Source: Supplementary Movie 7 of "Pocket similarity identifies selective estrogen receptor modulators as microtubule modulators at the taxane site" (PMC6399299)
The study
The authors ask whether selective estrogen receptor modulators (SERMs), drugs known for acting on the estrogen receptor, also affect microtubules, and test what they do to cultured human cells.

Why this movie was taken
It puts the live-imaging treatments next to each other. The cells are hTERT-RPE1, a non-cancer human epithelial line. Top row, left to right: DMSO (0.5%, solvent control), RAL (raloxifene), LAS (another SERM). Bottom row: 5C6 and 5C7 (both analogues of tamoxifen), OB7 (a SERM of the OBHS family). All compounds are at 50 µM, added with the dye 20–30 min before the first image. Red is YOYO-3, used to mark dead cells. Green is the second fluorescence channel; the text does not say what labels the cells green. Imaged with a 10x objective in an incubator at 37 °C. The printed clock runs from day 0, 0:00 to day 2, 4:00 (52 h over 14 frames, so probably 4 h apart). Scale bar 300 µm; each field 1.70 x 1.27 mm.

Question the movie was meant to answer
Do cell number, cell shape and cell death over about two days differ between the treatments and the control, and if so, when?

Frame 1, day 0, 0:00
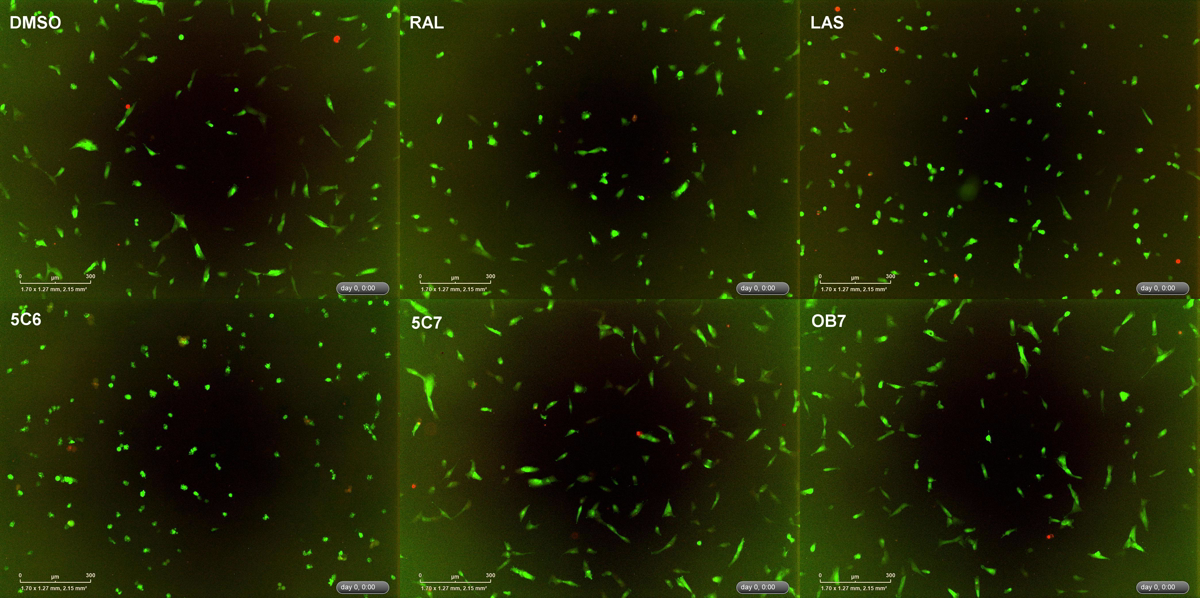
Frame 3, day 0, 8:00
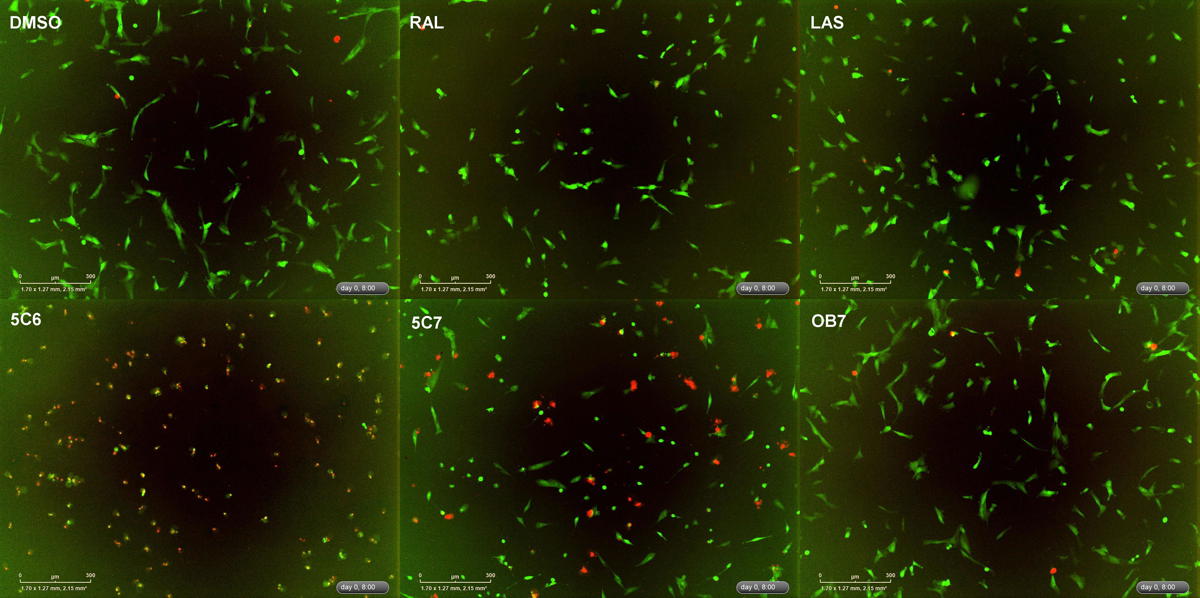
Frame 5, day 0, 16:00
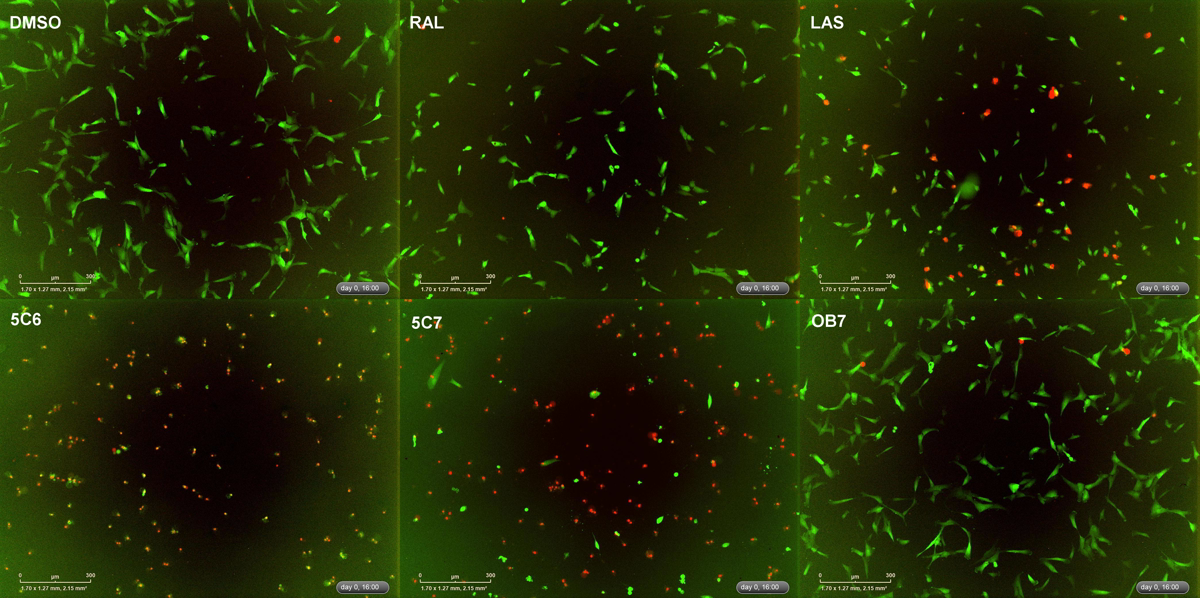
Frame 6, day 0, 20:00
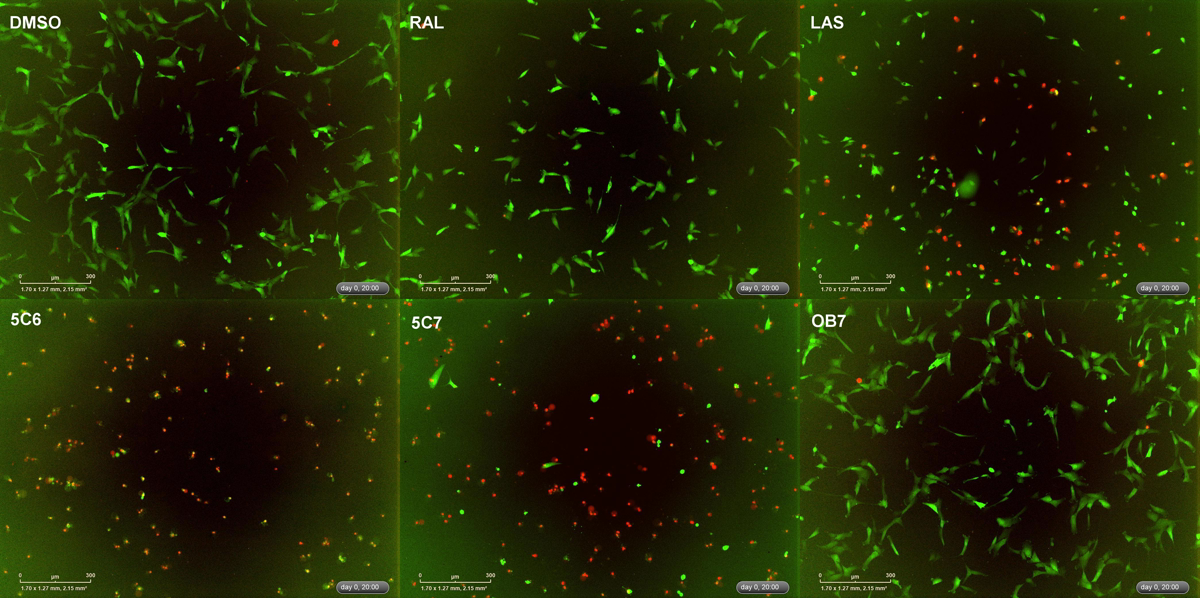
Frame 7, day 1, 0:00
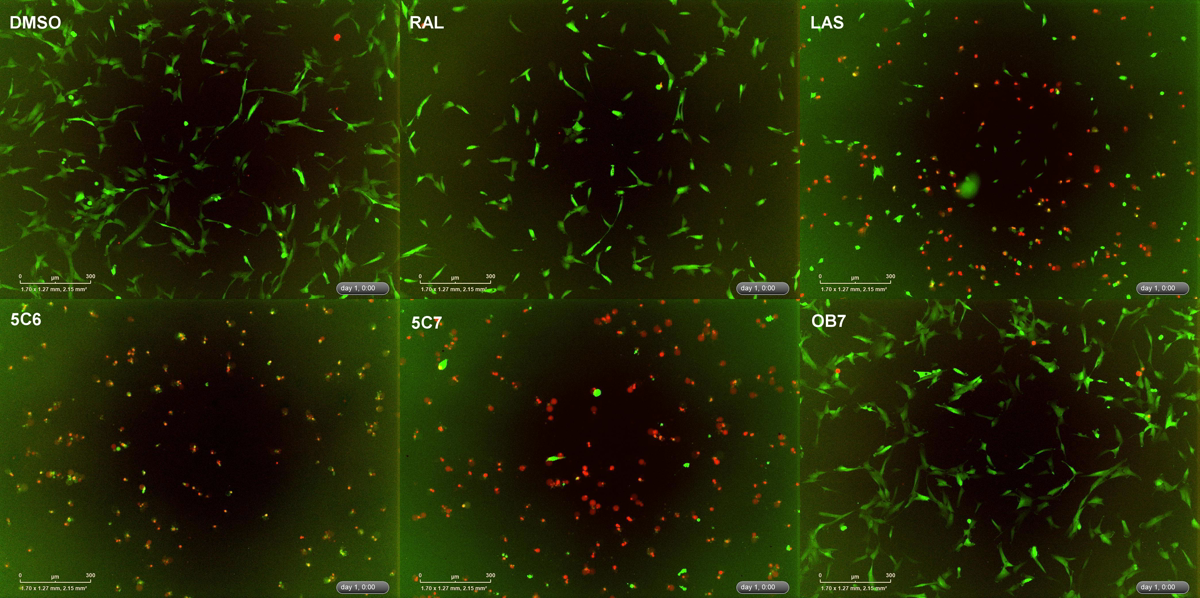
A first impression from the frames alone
RAL nearly stops population growth without killing, while the cells lengthen. Seen: RAL cells stay almost free of YOYO-3 and keep changing position, yet remain sparse to 52 h while DMSO and OB7 fields fill. The earlier notes put the increase at less than twofold, with no clear rise after about 28 h, and isolated cells lengthening from about 35 to 50 µm. Inference: growth and migration have been uncoupled from division, as in an interphase arrest, early senescence or a growth-factor or metabolic block. A sustained mitotic arrest should leave many bright round cells, which are not seen. The rise before about 28 h could mean that cells already past a checkpoint divided once and then stopped.

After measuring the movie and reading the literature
Raloxifene cells double about once, then stop
In one filmed field of human epithelial cells given a high dose of raloxifene, cell number roughly doubled over 28 hours and then stopped rising with almost no cell death, and the cells may have become larger on the second day, but that size gain is not secure.

What cannot be tested comes first. There is one raloxifene field; the separate raloxifene movie is the same well. Frames are 4 h apart and there is no DNA marker, so neither cause nor cell-cycle stage is visible.

The main observation holds. Green cells rise from 93 to 183 by 28 h, then stay at 164-181 to 52 h, while DMSO and OB7 grow about fourfold. The plateau survives changes of threshold and peak spacing. Only 2-7 red objects appear per frame, as in the control. The population makes about one doubling and stops without visible killing.

The lengthening holds only in part. Raloxifene cells start rounder, and by 24 h merely match DMSO cells (p 0.17-0.92). Between 24 and 52 h they gain about 17-23% in median area (p=0.038 and 0.007 at two thresholds). Against DMSO at similar counts the gain is clear at the higher threshold but borderline or absent at the lower one, and isolated DMSO cells at 12 h are just as long there. Low crowding and merged neighbours are not excluded.

The interpretation is partly supported. Round cells do not accumulate, which rules out sustained mitotic arrest, and two cells with recognisable vacuoles are seen undivided for 36-40 h; two of about 170 cells is an illustration, not a rate. The claim of uncoupled migration is not supported: after about 24-28 h raloxifene cells stay in place more than OB7 and mostly more than DMSO cells, though far less than dead ones.

The paper already contains the core. Fig. 5a plots the plateau with almost no death. Supp. Fig. 7 shows near-zero death at 50 uM and death from 75 uM. Supp. Fig. 6 shows slow confluence rise. Fig. 5c and Supp. Fig. 8 show faulty mitoses, and in the review file the authors say cells did not divide after the initial mitosis and did not accumulate at 2n.

Best explanation, inferred: one division, then an interphase stop. A preceding disturbed mitosis is a plausible cause, as RPE1 cells do stop after disturbed mitosis (PMC4946878). But the doubled count and the single nuclei in the overnight image leave a direct G1 or signalling block open. Growth during arrest is already known in RPE1 (PMC10659931). What remains possibly new is a modest late size gain in one field. FUCCI, p21 and a DNA marker at 5-10 min intervals, in independent density-matched wells, would decide.

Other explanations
(1) Direct G1 or growth-signalling block, cells past the block dividing once: about 0.3. For: same curve, no round cells, mostly single nuclei in Supp. Fig. 1; raloxifene lowers STAT3 phosphorylation at 50-75 uM in liver cancer cells. Against: authors' disturbed mitoses and no 2n accumulation. (2) Sustained mitotic arrest: under 0.03; round cells do not accumulate. (3) Division balanced by detachment or emigration: about 0.1. For: red objects count only attached dead cells, and the count drifts from 183 to 164-168. Against: cells stay in place more, two landmark cells do not divide, authors saw no second division. (4) For the size gain: ordinary spreading at low crowding, about 0.35; isolated DMSO cells at 12 h are as long at threshold 25. (5) For the size gain: merged neighbours, threshold or display scaling, about 0.25; significance depends on threshold.

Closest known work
Nearest: PMC6399299 (source, opened): same cells, drug and wells; already reports the plateau without death, abnormal mitoses and, in review, no second division. What is left as new is only a possible late size gain and reduced displacement. PMC4946878 (opened, passages): RPE1 cells stop in p53/p21-dependent G1 arrest after disturbed mitosis; trigger is centrosome loss or other mitotic delay, not raloxifene. PMC10659931 (opened, passages): RPE1 cells held in G1 by palbociclib keep growing and leave the cycle via p53-p21; enlargement without division is therefore known; different drug and six-day scale. PMC5464902 (opened, passages): raloxifene at 50-75 uM lowers viability and wound-healing migration of liver cancer cells; reduced migration is therefore a lead, but with apoptosis and in other cells. PMC6789014 (abstract only, not opened): a microtubule-modulating drug activates mitotic surveillance.

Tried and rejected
Sustained mitotic arrest: rejected by round-cell counts. Unchanged migration: not supported after about 24-28 h by two indices, though larger, sparser cells and panel stage jumps limit this, and actual tracks were not made. Density- and isolation-matched size comparison: mixed; clear at threshold 45 against DMSO, mostly not significant at 25, and absent in frame 13 at 25. Lengthening by 24 h beyond DMSO: rejected. Binucleate cells: nuclei not resolvable. Repeated frames: none in the RAL movie. First single-object run gave no output, rerun as a check. Title/abstract searches found no report of RPE1 enlargement under raloxifene.

